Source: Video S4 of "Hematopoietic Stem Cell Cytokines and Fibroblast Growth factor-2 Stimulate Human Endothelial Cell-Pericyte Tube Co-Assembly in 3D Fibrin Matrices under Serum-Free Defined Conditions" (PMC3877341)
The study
The authors culture human umbilical vein endothelial cells together with human brain vascular pericytes inside 3D fibrin gels, in serum-free medium of defined composition, as a model for studying blood vessel formation. They test which added growth factors and cytokines matter and how the two cell types behave together.

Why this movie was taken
It covers the late part of the culture; companion movies cover earlier times. The two cell types were mixed at random in the gel at 0 h. The gel contained SCF, IL-3, SDF-1α, Flt-3 ligand and FGF-2; the endothelial cells had been pre-treated overnight with VEGF and FGF-2. Green: endothelial cells (membrane-targeted AcGFP). Red: pericytes (mCherry). Single panel, inverted fluorescence microscope; cells lie at different depths, so some are out of focus. The movie runs from 72 to 120 h of culture, played at 12 frames/s. Related cultures were imaged every 10 min, but the interval for this file is not stated. No clock or scale bar is visible in the frames supplied.

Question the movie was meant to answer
What do the endothelial cells and the pericytes do, separately and relative to each other, between 72 and 120 h of culture?

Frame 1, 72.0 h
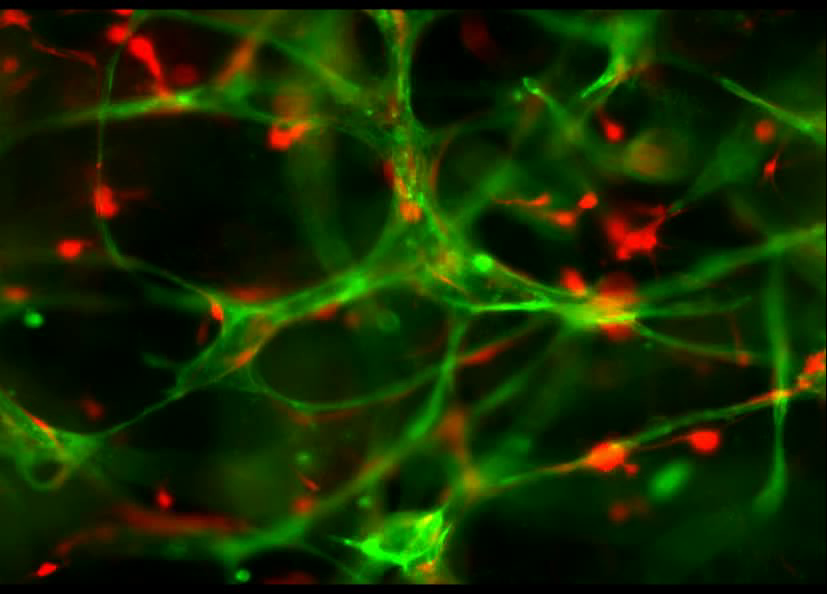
Two human cell types are building a capillary-like network here from a random mixture in fibrin. Endothelial cells, outlined by membrane AcGFP, form the tubes. In related 3D cultures they do so by fusing vacuoles and cutting matrix tunnels with membrane metalloproteinases such as MT1-MMP. Pericytes, filled with mCherry, are known from other work to be drawn in by endothelial PDGF-BB and HB-EGF; once on the outer wall they help deposit basement membrane and restrain tube width. With no serum, the supplied factors and the signals the cells exchange must sustain all this. The late window tests whether the network keeps remodelling and whether pericytes come to invest it.

By 72 h the endothelial cells have already joined into a branched, multicellular network. Broad trunks meet at a central junction, their bright margins around a dimmer middle suggesting lumens, though widefield imaging cannot prove it. Thin cords bridge neighbouring branches, and tapered free ends are probably sprouting tips. Pericytes are split between two states: some lie stretched along the trunks and junction, probably on the abluminal surface, while others remain rounded or short-branched in the gel between tubes. Recruitment therefore looks under way but incomplete. Some overlap may only be cells at different depths.

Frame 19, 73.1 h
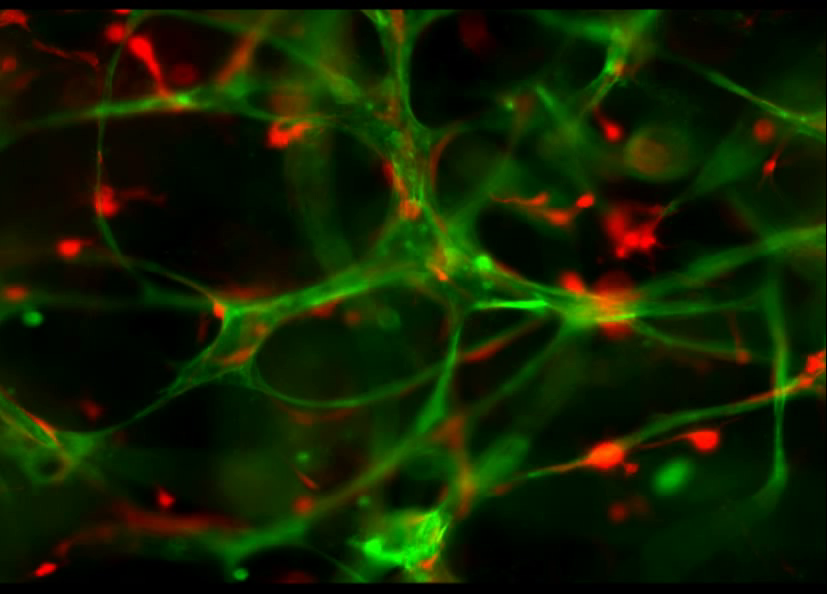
Over this first hour the endothelial network keeps its main architecture and remodels mostly at its edges. The trunks and central junction hold, while endothelial cells reshape thinner processes, probably through actin-driven protrusion and myosin-driven retraction. A short side spur near the left-hand junction fades away, and the hooked free tip in the upper network draws back and loses its hook. The branch descending from the central junction narrows at its upper end while a wedge of membrane thickens further down, suggesting a cell body sliding along the cord. The bright, spiky endothelial cell at the lower edge pulls in its side projections. Focus shifts could contribute to the fading.

The pericytes barely migrate. One on the thin left-hand cord extends a process into the gel, and one at the central junction becomes more compact and distinct. Most rounded pericytes between tubes stay put, so this hour shows no clear new recruitment.

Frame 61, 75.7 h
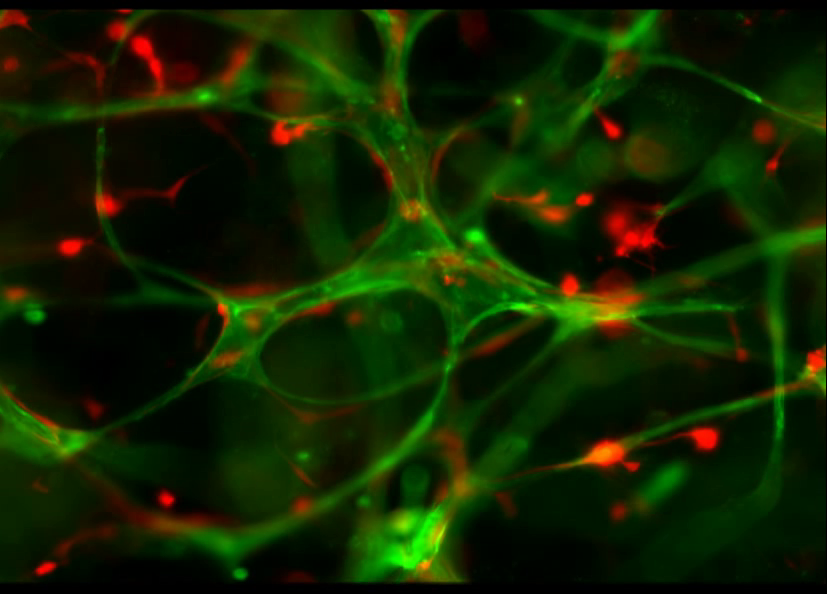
The endothelial cells are now reshaping the central junction, widening it into a webbed node. The straight, bright membrane edge on its right side holds until about 74.4 h, then bends and joins the descending branch as a smooth concave arc, while a thin membrane sheet fills the angle between them. Concave edges like this suggest tension between contracting, adherent cells, probably actomyosin acting through VE-cadherin junctions. Whether the lumen also extends here cannot be told. The wedge on the descending branch stretches downward into an even cord, fitting the idea of a cell body spreading along it.

Remodelling also adds and loses links. In the upper right, endothelial cells form a clearer continuous connection past a pericyte, while the upper part of the thin left-hand cord fades, through retraction or a depth change.

The pericyte on that cord extends its process further and forks the tip, probing the gel while its body stays anchored. From about 74.7 h a second, slender pericyte emerges beneath the upper-left trunk and angles down into the gel, so some pericytes here can leave a wall. Rounded pericyte bodies hardly move, and none yet reaches a new tube.

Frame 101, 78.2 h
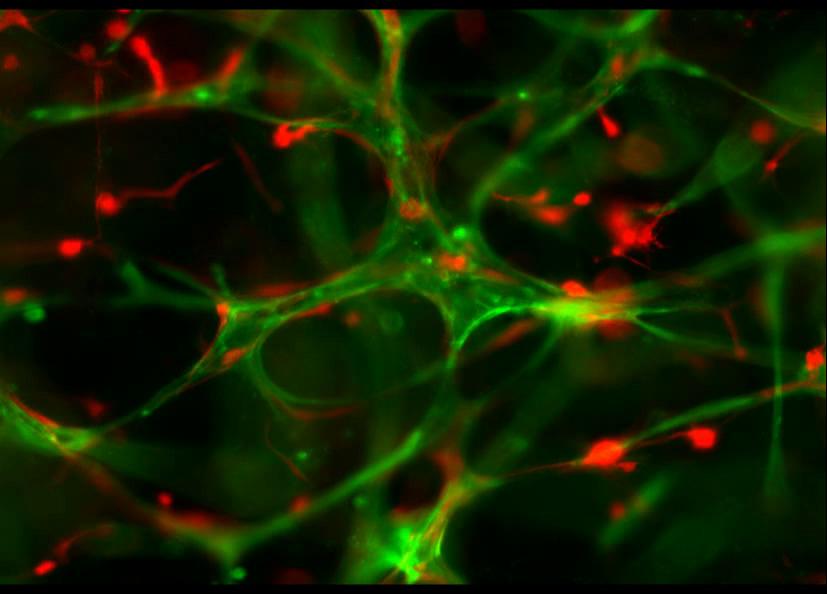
The endothelial cells are now pruning the network, and pericytes do not always follow. On the thin left-hand cord, the endothelium detaches above the pericyte and recoils steadily past it, ending by 77.7 h as a blunt stub. This settles the earlier doubt in favour of retraction over a depth change. The pericyte body stays put, leaving a hair-thin process along the vacated path; it probably grips fibrin or leftover matrix, as in the sleeves known from regressing vessels. So pericyte contact did not save this link.

Other endothelial ends also withdraw: the upper-left trunk loses its far end, and the right-hand vertical cord its curved foot. On the descending branch, the bright endothelial band separates from the central junction, leaving only a dim strand; lost adhesion under actomyosin tension is a likely cause. Protrusion continues too: a thin sprout rises from the left-hand junction by 77.2 h and shortens again by 78.2 h. The central web persists, so pruning is selective.

The slender pericyte draws away from the upper-left trunk, becoming a spindle that crosses the gel toward the left-hand trunk. It is a migrating cell, unlike the probing pericyte, which only lengthens its process.

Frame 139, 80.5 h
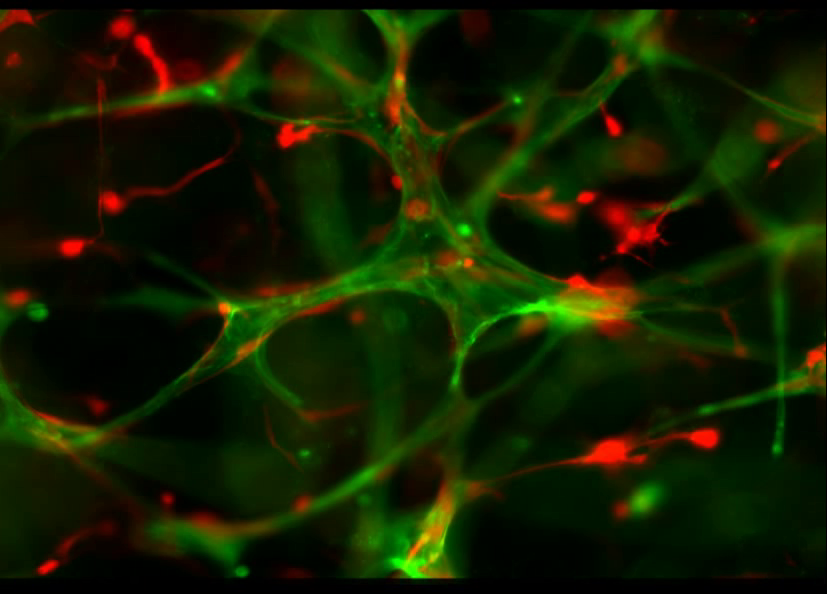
The endothelial cells keep pruning weak links while closing up the central web, so loss and reinforcement run side by side. The thin arc below the left-hand trunk breaks; its endothelium shortens to a blunt end, leaving a pericyte process lying ahead of it. On the lower-right cord the endothelium withdraws steadily from a bright pericyte, whose body and long process to the neighbouring trunk stay in place. Together with the earlier left-hand cord, this suggests pericytes anchor independently and do not reliably hold thin cords. The right-hand vertical cord also shortens to a compact bright tip, and a nearby rod-shaped endothelial cell rounds up, probably from lost adhesion, though death or division is possible.

Meanwhile the web's bright lower corner extends down and meets the descending branch again, so the separation noted earlier was only partial.

The slender pericyte, now free of the upper-left trunk, keeps crossing the gel toward the left-hand trunk, possibly drawn by endothelial PDGF-BB. As it passes, the probing pericyte's process reaches its former path and curves up along it toward the upper-left trunk. That pericyte's body has not moved.

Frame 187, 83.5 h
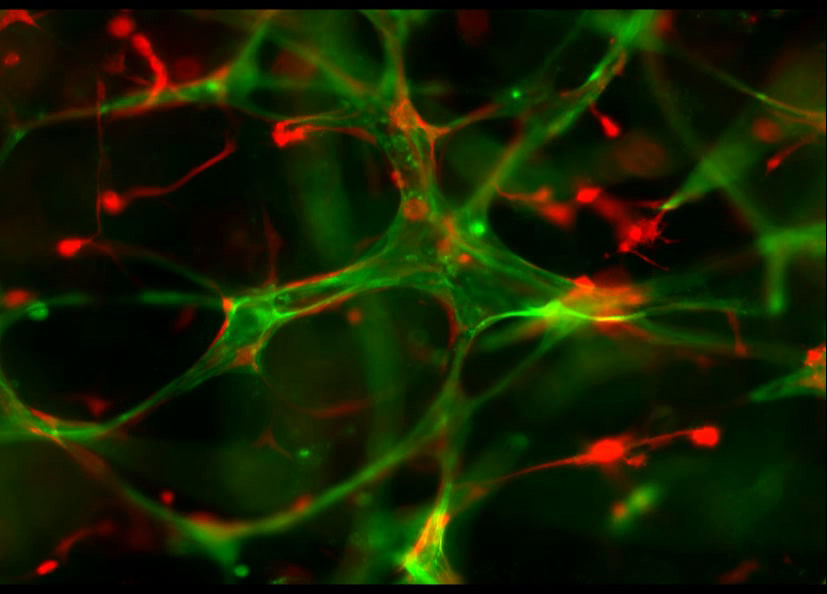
A pericyte now completes a journey between tubes while endothelial cells reel in loose ends and close new links. The slender pericyte that left the upper-left trunk touches the left-hand trunk with its leading end by about 82 h, and its body draws in close by 83.5 h. In related cultures pericytes occasionally leave one tube and settle on another (PMC9441561); this is new recruitment to that wall, though depth contact is not proven.

The broken arc below the left-hand trunk is absorbed into its parent wall, leaving a small nub, and the left-hand junction widens into a node. The right-hand vertical cord shortens steadily almost to its base, and the lower-right cord withdraws further, probably by actomyosin contraction after losing their far anchors. Meanwhile a cord nearly spans from the node toward the far-left endothelium, and the lower-left branch becomes continuous where a thin pericyte-marked strand was already visible. Pericyte tracks may guide regrowth, though depth changes could exaggerate the gain. The central web's lower corner draws upward, leaving a thinner but still connected branch.

Pericytes also spread along walls: one on the upper trunk broadens and sends a process down its edge. Rounded bodies in the gel stay put.

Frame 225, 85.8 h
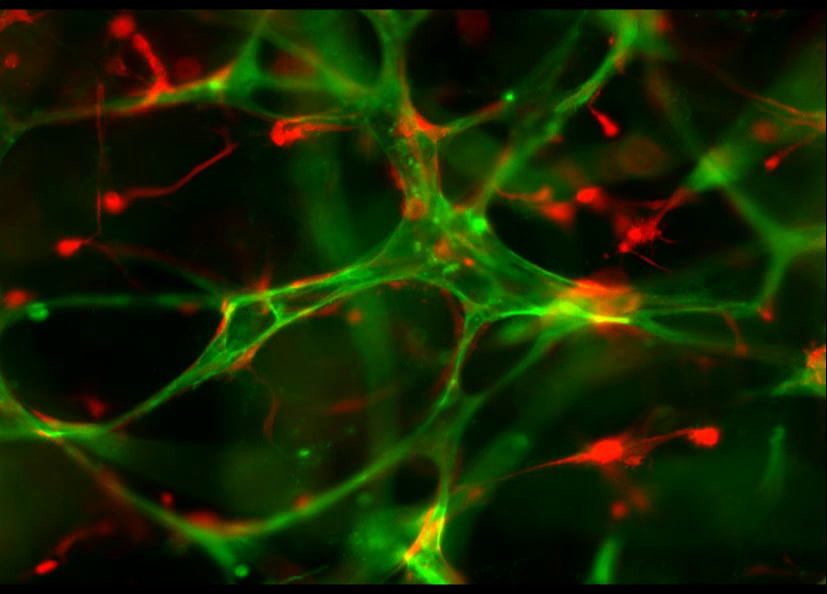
The endothelial cells are now hollowing the left-hand node and rejoining a link that had looked lost. Until 84.6 h the node is largely filled with membrane signal; by 85.0 h it opens into a dimmer compartment with bright margins and a thin membrane septum at its trunk end. This fits lumen spaces expanding, perhaps by vacuole fusion, with the septum as a wall between them, but a gap torn through a thin sheet would look similar.

The right-hand vertical cord swings toward the web's rightward branch and meets it by 85.8 h beside a pericyte spot. My earlier reading of simple pruning was therefore incomplete: a retracting end can re-anchor. Nearby, a pointed endothelial process recoils into its junction, while a pericyte process spans the vacated path.

In the lower right, a compact endothelial cell elongates and crawls away from its pericyte neighbour, so it is alive and motile.

Pericytes gather around the node. The migrant from the upper-left trunk shortens from a spike standing off the trunk into a body against its upper wall, having crossed the whole gap in about 9 h. Another body just outside the node shifts to touch the newly bridged far-left cord, and one in the gel below draws closer and links to a node pericyte.

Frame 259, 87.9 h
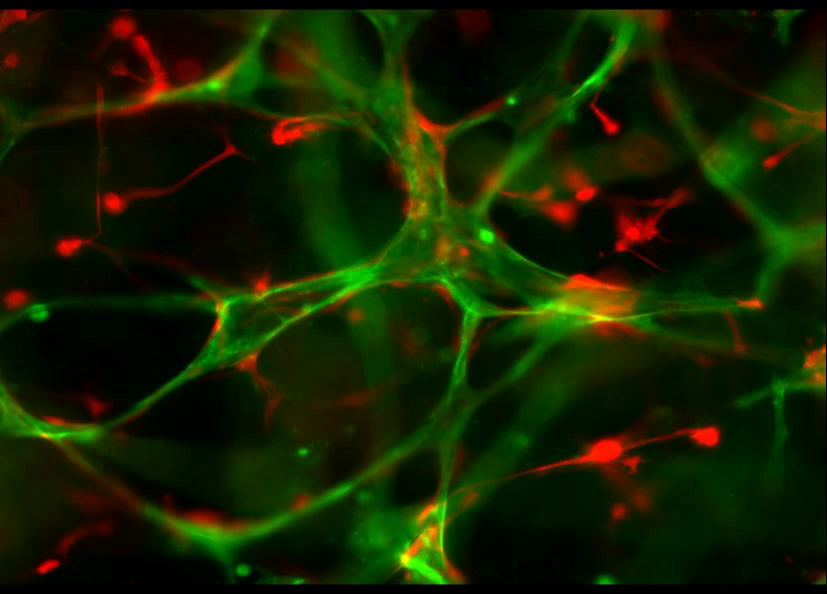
The endothelial cells are still swapping links, while wall-associated pericytes spread further. In the left-hand node the membrane septum thins and disappears by 87.9 h, leaving one dim space running into the trunk. That fits neighbouring lumens joining, although a slackened strand retracting would look the same. The web's lower corner draws into a tight, bright point, probably under actomyosin tension.

Two endothelial cells move in the lower right. The compact one that crawled away from its pericyte draws in its rear within about 20 minutes near 86 h, rounds up and leaves at the field's lower edge; this looks like rear release by a moving cell. A second, which had come into focus to its right by about 85 h, climbs and meets the cord beside the pericyte at the field edge by 87.5 h, apparently joining the network. The lower-left link loses most of its endothelium but keeps a pericyte-marked strand, so the regrowth I noted there was not stable.

The rounded pericyte on the upper trunk flattens along the wall, and the one at the right-hand re-anchoring site stretches along the branch, consistent with growing abluminal coverage. Most rounded pericyte bodies in the gel remain in place.

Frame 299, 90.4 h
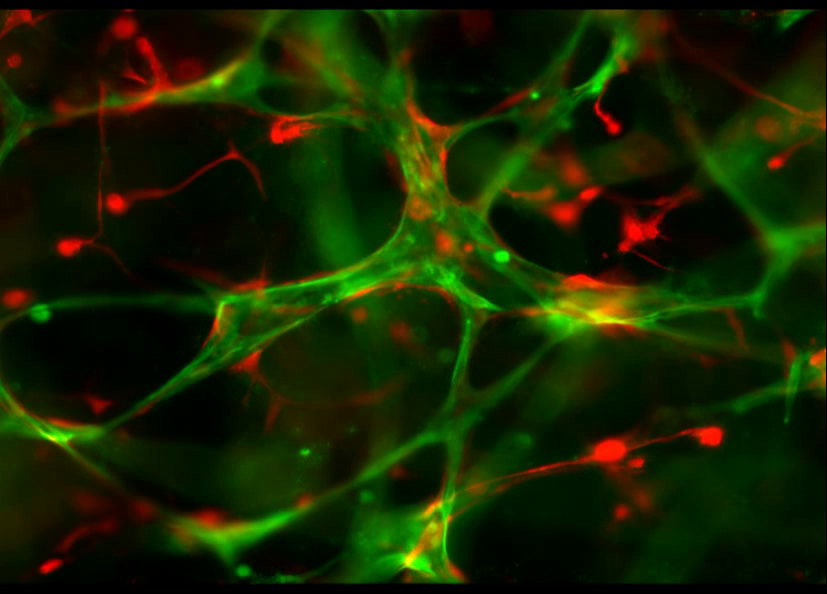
The endothelial cells are shifting membrane within the central web while a pericyte abandons one tube. At the web's lower corner, the bright endothelial edge parts from the descending branch and stretches toward the rightward branch as a pointed process, then pulls back slightly. The bridge beyond it loses most of its endothelial signal but keeps a thin pericyte strand, probably held by its own adhesions. A rounded, bright endothelial body slides along the web's right side; whether it is a motile cell or a dying one shed into a lumen is unclear.

Elsewhere the right-hand cord fuses into a continuous endothelial bend by about 89.2 h. The pericyte at that site does not stay to cover it: from about 88.5 h it extends downward, its body leaves the branch by 89.5 h, and by 90.4 h it lies in the gel alongside the spike of the endothelial cell that joined the field-edge cord. Coverage here was lost by migration.

The probing pericyte grows a new extension that bends down from its tip, away from the upper-left trunk. This weakens my earlier idea that it was homing there; local exploration fits better, since its body stays anchored.

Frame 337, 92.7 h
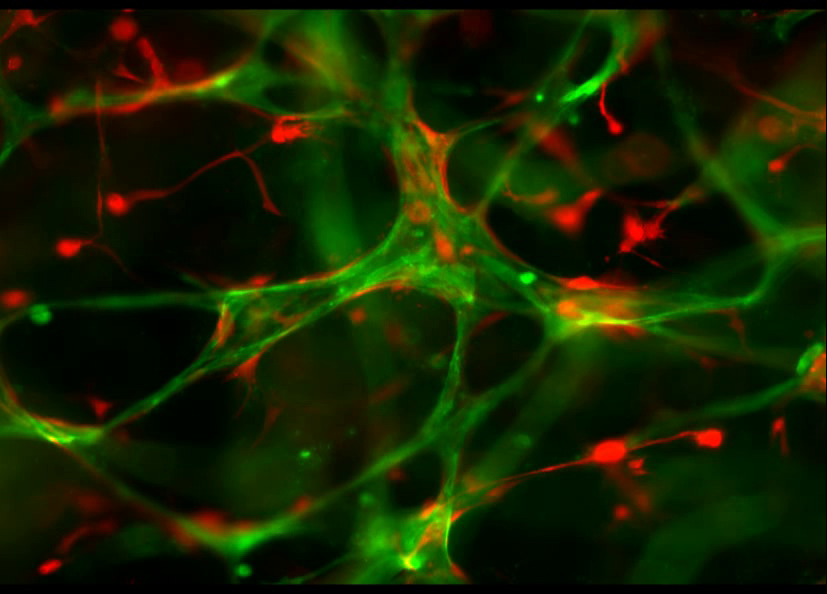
The endothelial cells are now repairing the central web by spreading rather than pulling. The pointed process at its lower corner recoils by about 91.2 h, then the same region broadens into a blunt-edged, ruffled sheet that fills the corner and meets the descending branch again. This switch fits a lost anchor followed by Rac- and Arp2/3-driven lamellipodial spreading, though I cannot see actin. A dim membrane bridge reappears toward the rightward branch while the pericyte strand bows below it, so that link was not simply lost.

The rounded endothelial body keeps sliding along the web's right side toward that branch. Its steady, directed path favours a motile cell over passive debris, but does not prove it.

At the right edge, the pericyte that left the rightward branch passes down beside the endothelial spike, crosses the cord by 91.7 h and enters the gel below with a forked front. The endothelial cell meanwhile withdraws that spike and rounds against the field-edge pericyte, and the cord becomes more continuous. Pericyte signal along the junction's right margin grows clearer, suggesting process spreading or a better focal plane. The probing pericyte's downward branch lengthens, and by about 92 h its process is joined to a pericyte under the upper trunk; both bodies stay anchored.

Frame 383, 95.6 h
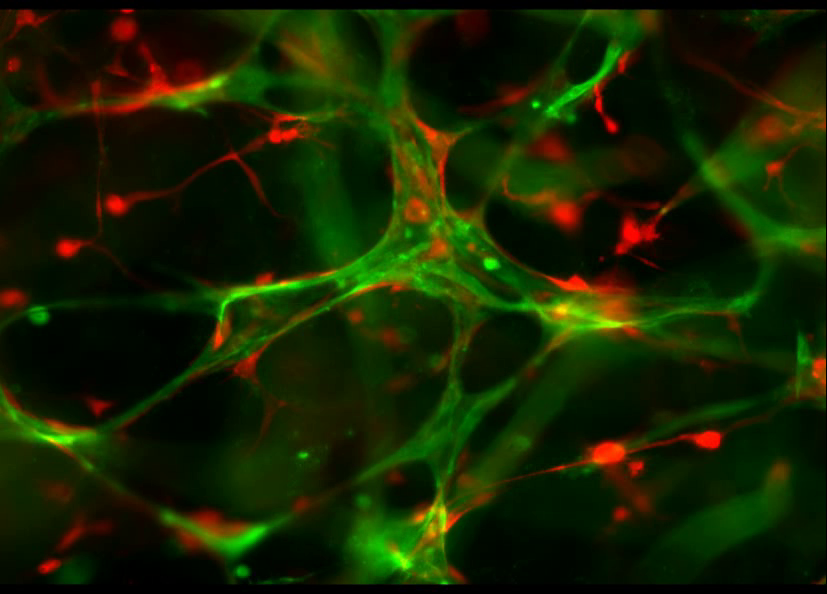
The endothelial cells are now switching the web's lower margin from the descending branch to the rightward branch. From about 94.1 h the corner sheet stretches sideways, and by 95.1 h it has become a bright, continuous band into that branch, enclosing a dim compartment that could be lumen. The descending branch's upper end dims meanwhile and its lower fork spreads into a web, so the earlier repair there was partial.

The rounded endothelial body reverses after 93.2 h, looks lobed near 94.1 h, then moves back toward the junction. This weakens my case for directed migration; a loose or dying cell shifting within a lumen fits equally well.

The lower-left endothelium withdraws along both arms while pericyte signal persists, and the right-hand bend thins again.

In the lower right, the pericyte that left the rightward branch reaches another tube. It trails downward through the gel, meets the rising end of an out-of-focus endothelial tube by about 95 h and merges with it by 95.6 h. Pericytes are known to invade toward endothelial PDGF-BB, PDGF-DD and endothelin-1 (PMC9441561), but no cue is visible here. The link between the probing pericyte and its neighbour under the upper trunk thickens.

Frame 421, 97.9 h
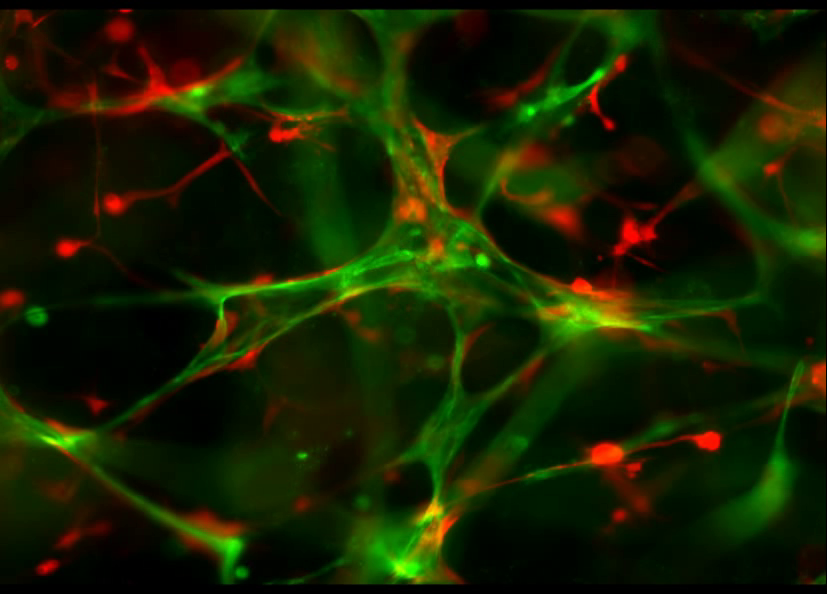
The endothelial cells are now swapping partners, and some new links form along or beside pericytes. From the upper-left trunk, endothelium pushes a short sprout down to the forked process of the probing pericyte by 97.9 h. That pericyte could be giving it a path, though overlap in depth may mimic contact.

In the lower right, the endothelial cell at the field-edge pericyte sends a spike downward after about 96.7 h. By 97.9 h a taut thread joins it to the out-of-focus tube, which has shortened into a teardrop. Protrusion followed by contractile pulling would explain this, although the tube may have supplied part of the thread.

The lower-left endothelium loses its arm toward the descending branch while refilling the opposite one, where pericyte signal had remained.

In the web, the bright lower band loosens and dims as the descending branch's upper cord sharpens, so the switch I described was not lasting. The rounded endothelial body merely drifts back slightly. Most pericyte bodies stay anchored.

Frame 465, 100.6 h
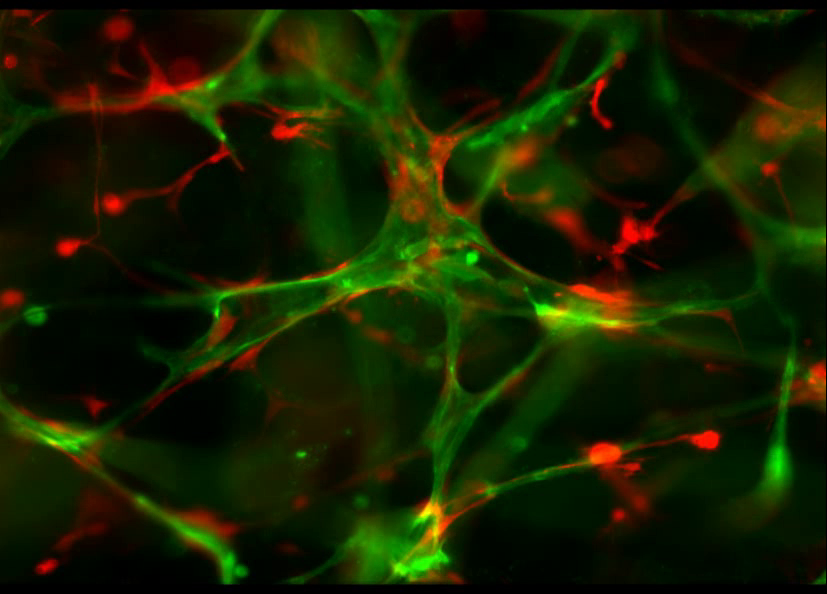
The endothelial cells are now regrowing links they had lost, often where pericytes remained. In the lower right, endothelium spreads along the long pericyte process that had lain bare since about 76 h, forming a nearly continuous cord to the bright pericyte. This strengthens the idea that surviving pericytes, or matrix they keep, guide regrowth. In the upper right, the endothelial segment extends steadily toward the central trunk until its blunt end lies beside the trunk pericyte, and the upper-left trunk thickens its upward arm.

Contact does not ensure stability. The sprout to the probing pericyte runs along its process by about 99.3 h, then shortens as that process also retracts. Below the left-hand node, from about 99 h endothelium pushes a ruffled, forked sprout out into the gel, while the cord beyond it thins and leaves its pericyte strand more exposed. In the web, a thin thread gives way by 100.6 h and the rightward branch's end contracts to a bright point, suggesting released tension.

The rounded pericyte there flattens along the wall, probably increasing coverage. The teardrop cell compacts as the out-of-focus tube draws in behind it, leaving dim pericyte signal on the vacated path; its thread now reaches the right-hand bend.

